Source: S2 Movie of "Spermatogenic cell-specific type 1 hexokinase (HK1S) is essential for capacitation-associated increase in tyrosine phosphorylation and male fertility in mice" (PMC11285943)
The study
The authors use CRISPR/Cas9 to make mice lacking Hk1s, the spermatogenic cell-specific form of hexokinase 1, an enzyme that catalyses the first committed step of glycolysis. They examine male fertility and sperm structure, metabolism and function.

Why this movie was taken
It is one of four real-time videos made for the sperm motility analysis, alongside computer-assisted measurements. It shows sperm from the cauda epididymis of Hk1s−/− (knockout) mice after 10 min in TYH medium at 37°C, which the authors call the non-capacitated condition. S1 Movie is the Hk1s+/− control at the same time; S3 and S4 Movies are the two genotypes after 2 h (capacitated condition). Single panel, transmitted light, Hoffman modulation contrast (Olympus IX71), original magnification ×200; no fluorescent marker, so grey levels only show the relief of the cells. The black side bars are not part of the image. The text says real time, but frame interval and movie duration are not stated, and no clock or scale bar is visible in the two frames seen.

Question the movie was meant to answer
How do sperm without HK1S move after 10 min in the medium, to be compared with the control movie?

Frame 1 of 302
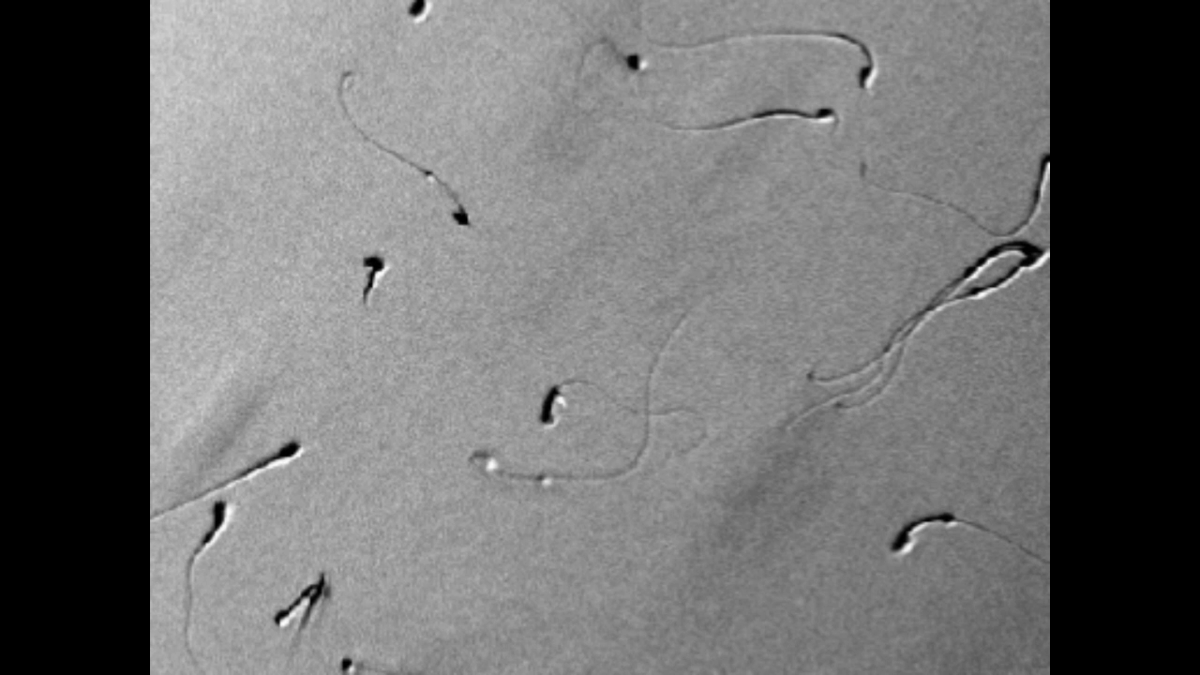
These are mouse sperm from the cauda epididymis, each a hooked head driven by a long flagellum. The midpiece, wrapped in mitochondria, makes ATP by respiration. The longer principal piece is known to carry glycolytic enzymes, many bound to its fibrous sheath, so they can supply ATP close to the dynein motors that slide the microtubules and bend the tail. Hexokinase starts that pathway by phosphorylating glucose. These cells lack HK1S, so the movie asks how well the flagellum beats when this step is impaired. Standard TYH also contains pyruvate, which could still feed the mitochondria, so some beating would not be surprising.

After 10 min in medium, the sperm lie scattered with heads pointing in various directions, and most visible flagella are intact. Tail shapes differ: some are nearly straight, some gently curved, and one at lower right is strongly arched just behind the head. A cell at lower left appears folded into a narrow V, and tails near the right edge overlap in a loop. These could be moments in a beat, fixed bends or overlapping cells. A single frame cannot separate them, nor show whether any cell is swimming; later frames must reveal whether bends travel along the tails and heads advance.

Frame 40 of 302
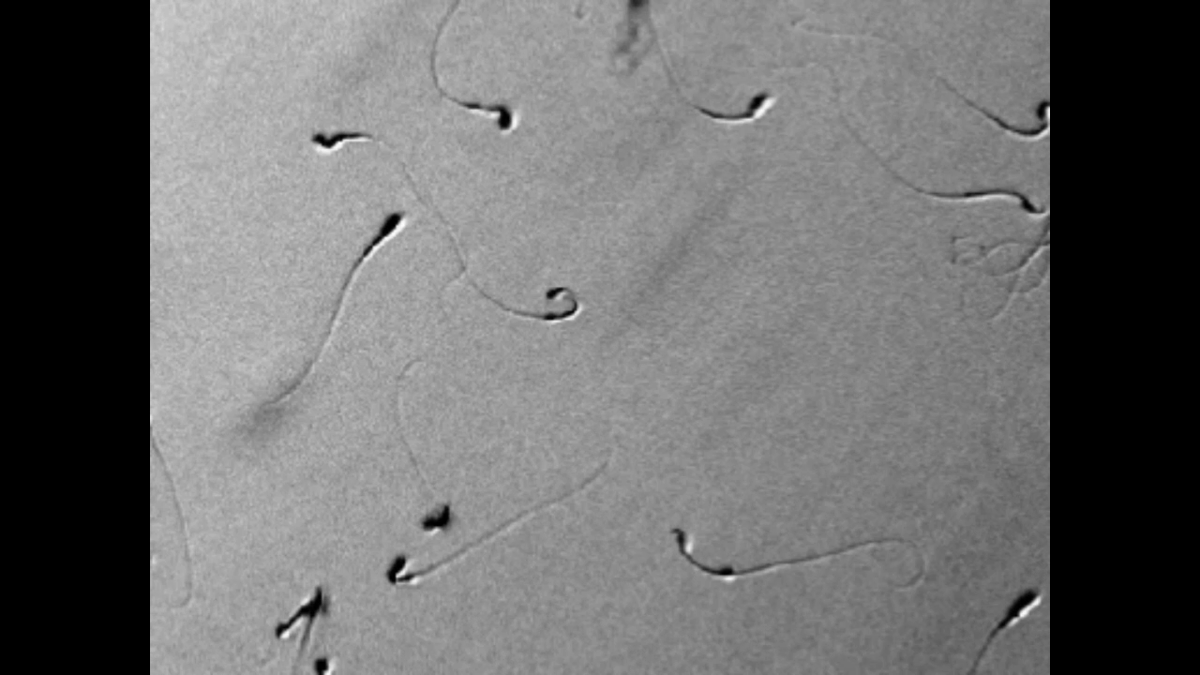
Most of these HK1S-deficient sperm are beating and swimming, so their flagella still have enough ATP for dynein to bend them repeatedly. One cell on the left advances head-first by roughly its own length as its tail curves one way, straightens and curves again. Others swim left or right while the folded cell stays put, so this is self-propulsion, not drift.

The arch behind the head of the cell at lower right was a moment in its beat: it straightens and reverses as the cell progresses. A sperm near the centre curls its anterior flagellum tightly, straightens, then curls again while still advancing. The overlapping tails at the right edge open and spread, so their loop was not a fixed bend either. Only the folded cell keeps its shape, probably a fixed hairpin in an immotile cell.

Mitochondrial respiration or another hexokinase could supply the ATP; the movie cannot tell which. Whether the beating is weaker than normal needs the control.

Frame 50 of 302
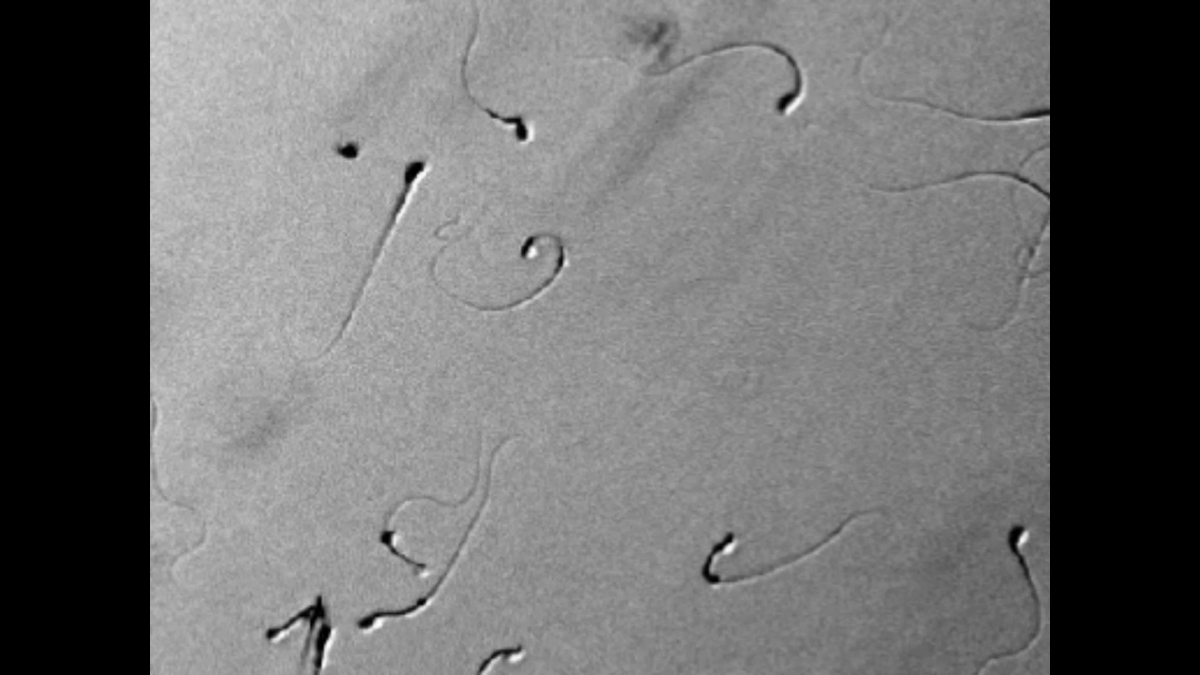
These HK1S-deficient sperm bend strongly well beyond the mitochondrial midpiece. The sperm near the centre shows it best: it goes from a tight curl behind the head, with a straighter tail, to one open spiral that takes in most of the flagellum. Bending that strong in the principal piece probably means that dynein there has usable ATP, whether diffusing from the midpiece or made locally. Only two new postures appear here. Mouse sperm in bicarbonate medium beat at about 9 Hz [PMC4354980], so at usual video rates a whole beat could pass between postures, and the direction in which bends travel cannot be read.

The sperm at top centre reverses its anterior arch. The long cell at left straightens and moves head-first, and the one at lower right also advances. The arched cell left of it instead sharpens its bend and gains no ground, so deep bending does not always mean progress. The upper-left sperm's tail probably tilts out of focus. The folded cell still keeps its shape.

Images repeat in this recording, so apparent pauses are not flagellar arrests and beat frequency cannot be read here.

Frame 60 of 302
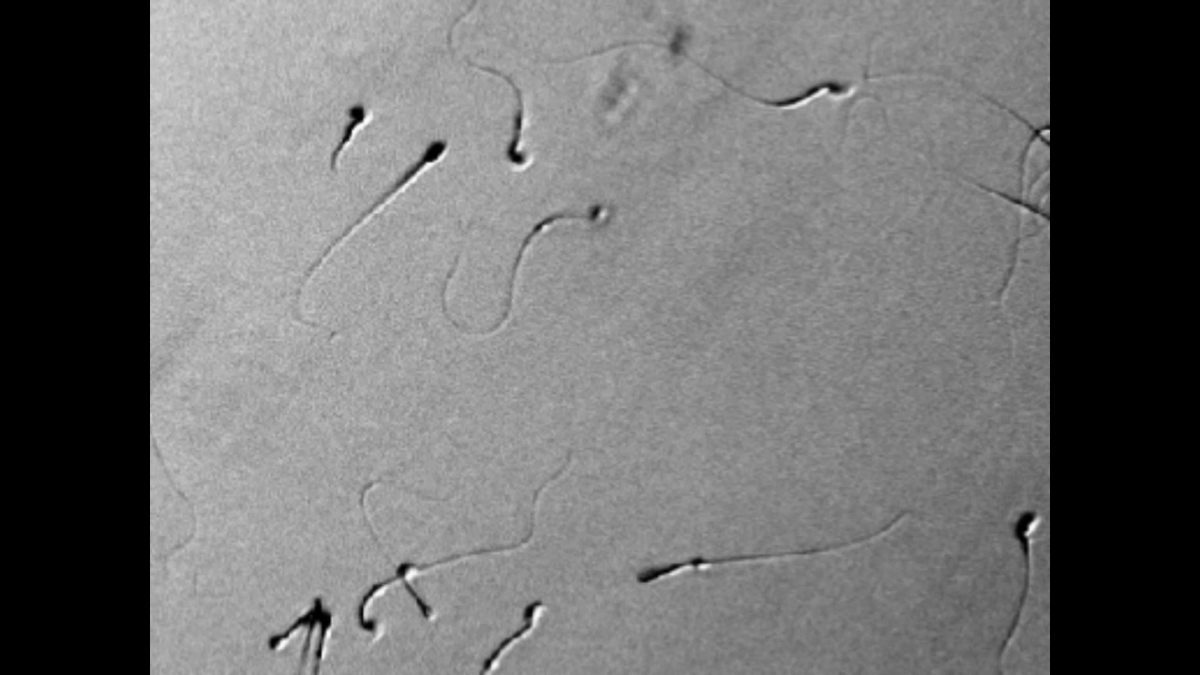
These HK1S-deficient flagella are alternating bend direction, as a beat requires when dynein activity switches between opposite sides of the axoneme. The sperm near the centre shows this best: its tight curl opens, a bend of opposite sense occupies the region behind the head, and a deep bend of the original sense now lies in the distal half of the tail. The old bend may have travelled tipward as a new one formed, but with only one new posture here a whole beat could have been missed. Either way, the thin principal piece is still bending strongly. The top-centre sperm also reverses its anterior arch and moves its head forward.

The sharply bent sperm at lower right of centre unfolds, but its tail gains little ground; much of its head displacement is the swing of the front end. The nearly straight sperm at upper left does advance. Its neighbour's midpiece comes back into view, supporting tilt through focus. The folded cell remains rigid.

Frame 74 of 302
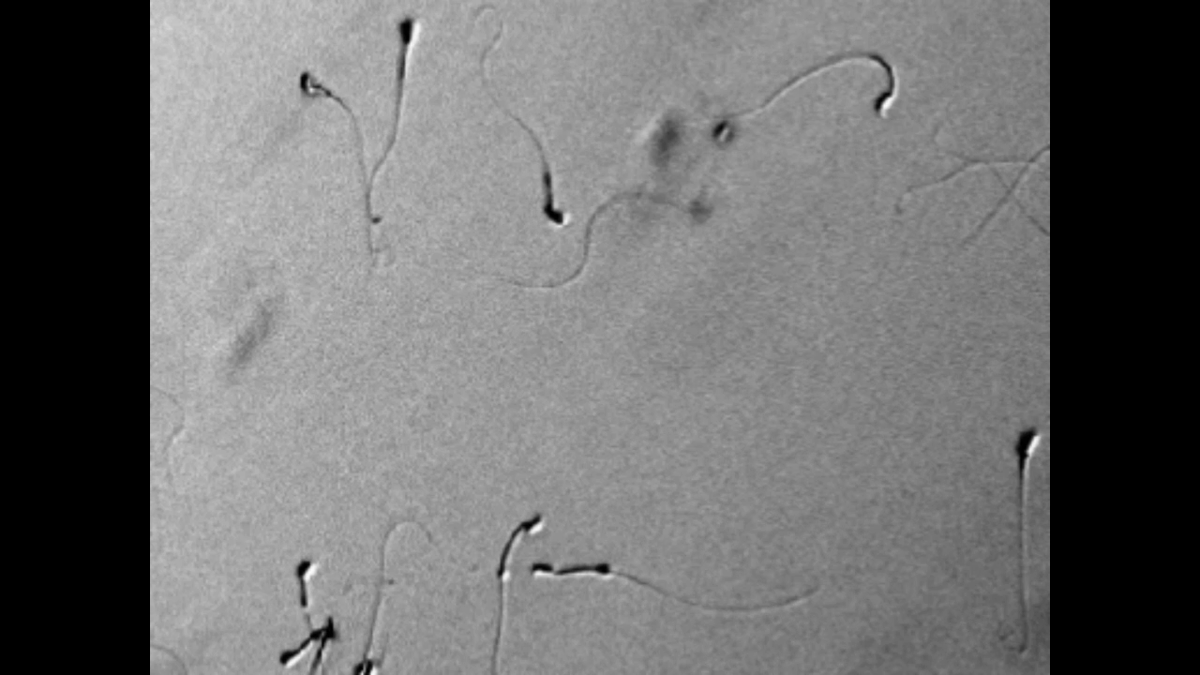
These HK1S-deficient sperm are turning alternating bends into net forward swimming. The downward-pointing sperm near the top shows it well: its head swings from side to side, but each swing ends further ahead. The sperm that had unfolded at lower right of centre was gaining little ground before; now its head and tail have both shifted head-first, by about a third of its length.

Paths are not all straight. At upper left, two neighbours separate as one keeps going and the other bends sharply behind the head and turns away. The sperm near the centre advances with its bends still alternating, while its head blurs, so it is probably tilting or swimming out of the focal plane. The right-hand sperm at the top hooks deeply behind the head, but one such bend does not establish hyperactivation.

The folded cell shifts slightly without changing shape as neighbours pass, probably pushed by contact or flow.

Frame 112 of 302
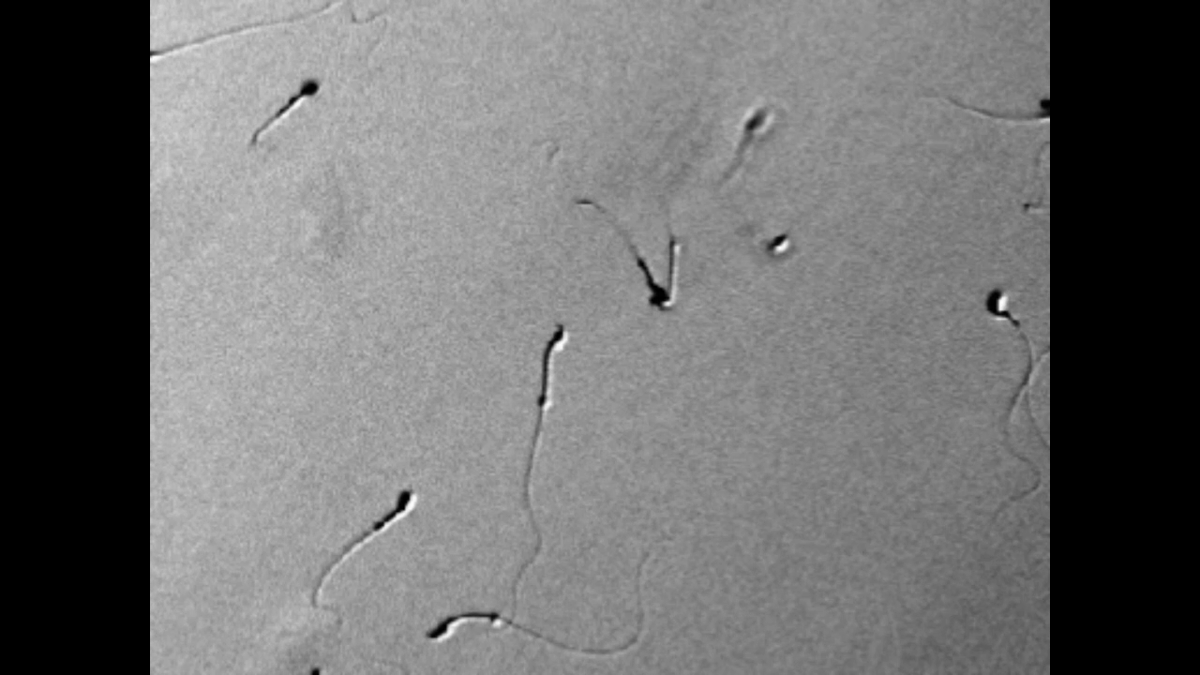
These HK1S-deficient flagella sustain propulsion over repeated beats, consistent with ATP supply keeping pace with dynein's use over this interval. The upward-pointing sperm low in the field advances about two-thirds of its length on a nearly straight path, its head swinging only slightly. Its neighbour pointing left hooks deeply and almost stalls, then straightens and moves head-first. The hooked sperm at upper right likewise releases its bend and swims to the field edge, so that hook was a passing phase of its beat and no sign of hyperactivation.

Several cells swim in depth. The sperm that had turned away at upper left shrinks to an end-on head, then reappears pointing the opposite way, probably having turned through the focal plane. The blurred central cells also appear end-on. The new V near the centre is probably two overlapping sperm rather than a folded tail. The rigid folded cell drifts down until only its apex shows at the lower edge, probably carried by flow or contact, while neighbours swim the other way.

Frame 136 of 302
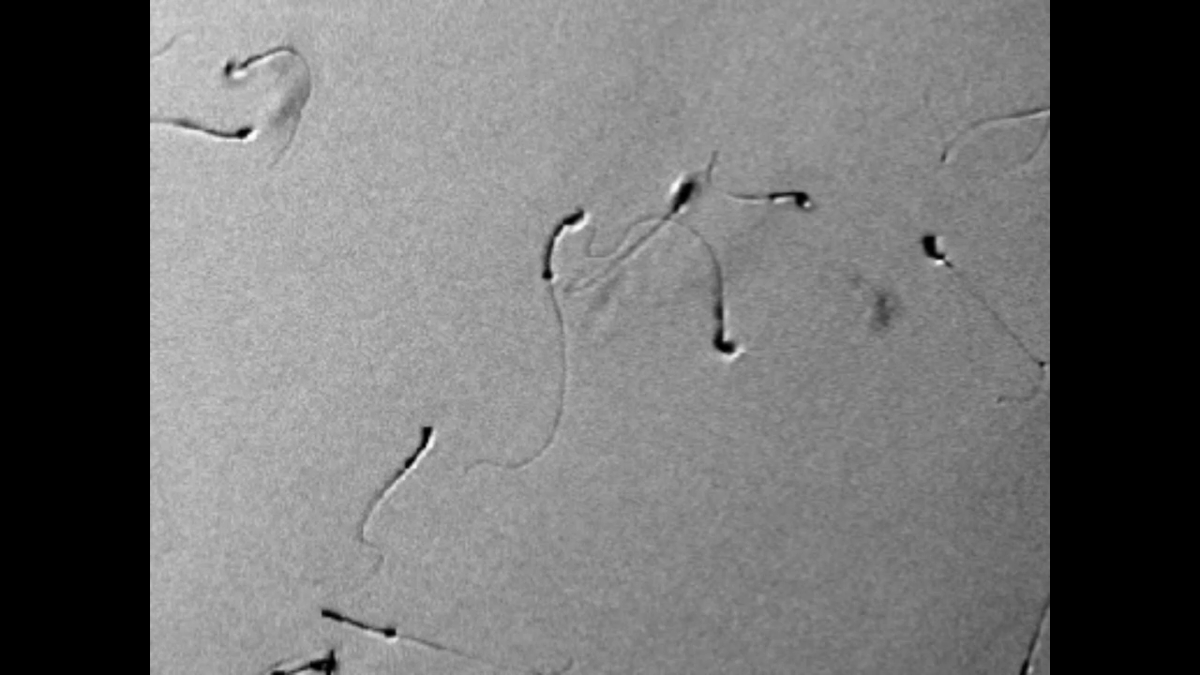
Most of these HK1S-deficient sperm keep swimming, but with differing paths, suggesting that they differ more in how bends are balanced between the two sides of the flagellum than in whether they can beat. The long upward-pointing sperm alternates its anterior bend and still advances by over a third of its length. The sperm at upper left instead swings its head from up-right to left beneath a deep arch. A lasting bend bias could turn it, as could rolling or tilting.

The V near the centre was indeed two overlapping cells: their heads move apart, each with its own tail, so brief contact has not left the heads stuck together. The sperm beyond them passes from end-on to full profile, supporting movement in depth, while its neighbour blurs away.

Nothing yet shows energy failure, but neither ATP level nor normal vigour can be judged here.

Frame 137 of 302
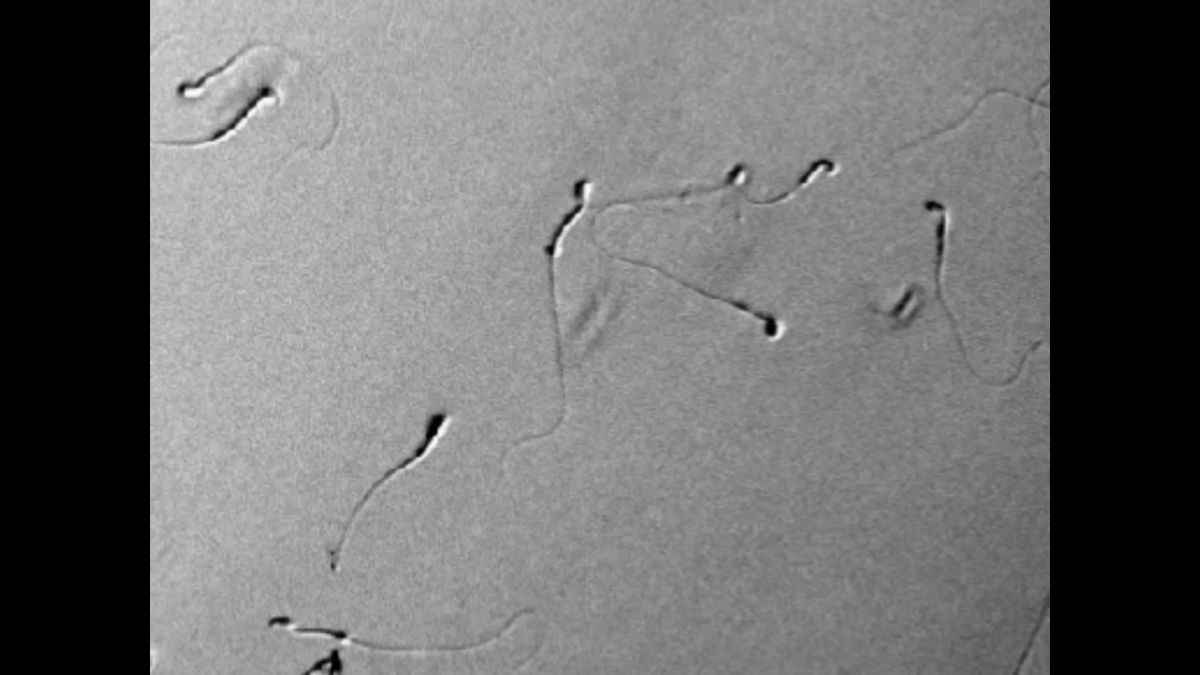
Nearly all of these HK1S-deficient sperm change posture at once over this single frame. That is better explained by repeated images ending in a time jump than by synchronised beating, so it is not a burst of speed. Different flagella occupy different beat phases. The right-hand sperm goes from an almost straight tail to alternating bends as its head moves forward, and the small one above the centre reshapes its hooked front into an S. The left-pointing cell near the lower edge advances about a sixth of its length.

The downward-pointing sperm swings its front end around toward the right, its arch opening behind the midpiece, so much of its head movement is turning. The blurred cell beside it comes back into profile, again suggesting rotation or tilt. Their tails now meet in a new V, again probably overlap.

The folded cell, which has drifted back into view at the lower edge, keeps its rigid V while active neighbours swim past.

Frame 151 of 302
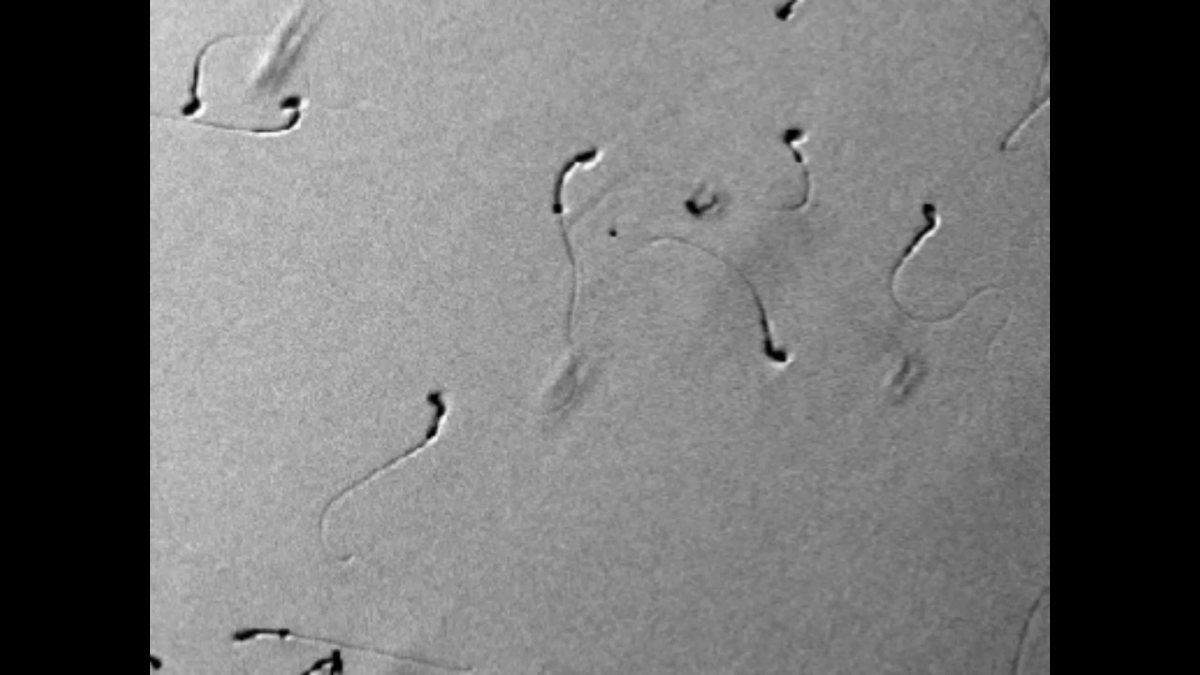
The HK1S-deficient sperm still reverse their bends, but similar bending produces unequal progress. The right-hand sperm straightens its tail, then throws it into a deep curve while its head swings sideways and back, with almost no net gain. This is probably the head recoiling against the beat. The left-pointing sperm at the lower edge instead moves ahead by about a sixth of its length past the unmoving, rigid V. At low Reynolds number, thrust depends on how bends travel and balance along the tail, as well as their depth. With only two new postures here, a small gain may be one phase of a beat.

The downward-pointing sperm's tail now forms its own broad arch, and the cell whose tail it met is end-on again, favouring overlap over attachment. The left member of the upper-left pair swings its head downward nearly in place. Another sperm enters head-first from above, so the visible population is changing.

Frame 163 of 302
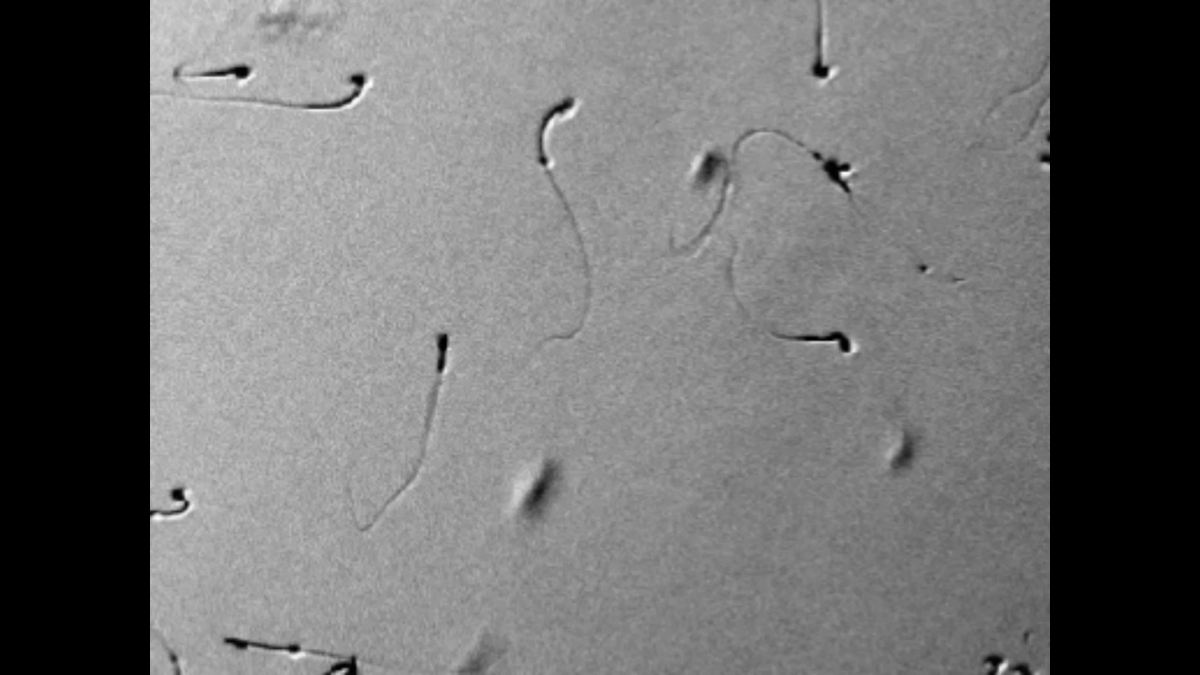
The HK1S-deficient flagella are producing net displacement as well as head recoil. The central upward-pointing sperm straightens, then hooks again toward the same side behind its head. Compared at this similar beat phase, the head is about a fifth of a cell length further ahead, though beats could have been missed among only three new postures. The right-hand sperm, which had just gained almost nothing, now swings around and travels about a third of its length head-first, so that lack of gain was a phase of its beat. The left-pointing one at the lower edge now gains little, tilting through focus beside the rigid V.

Bending still reaches far along the principal piece: the long sperm's anterior tail is almost straight while its distal end forms first a small loop, later a sharp bend. This continues to argue against local ATP exhaustion, although the far tip could be partly bent by drag.

The right-hand sperm's head now overlaps the small cell's; adhesion cannot be judged yet.

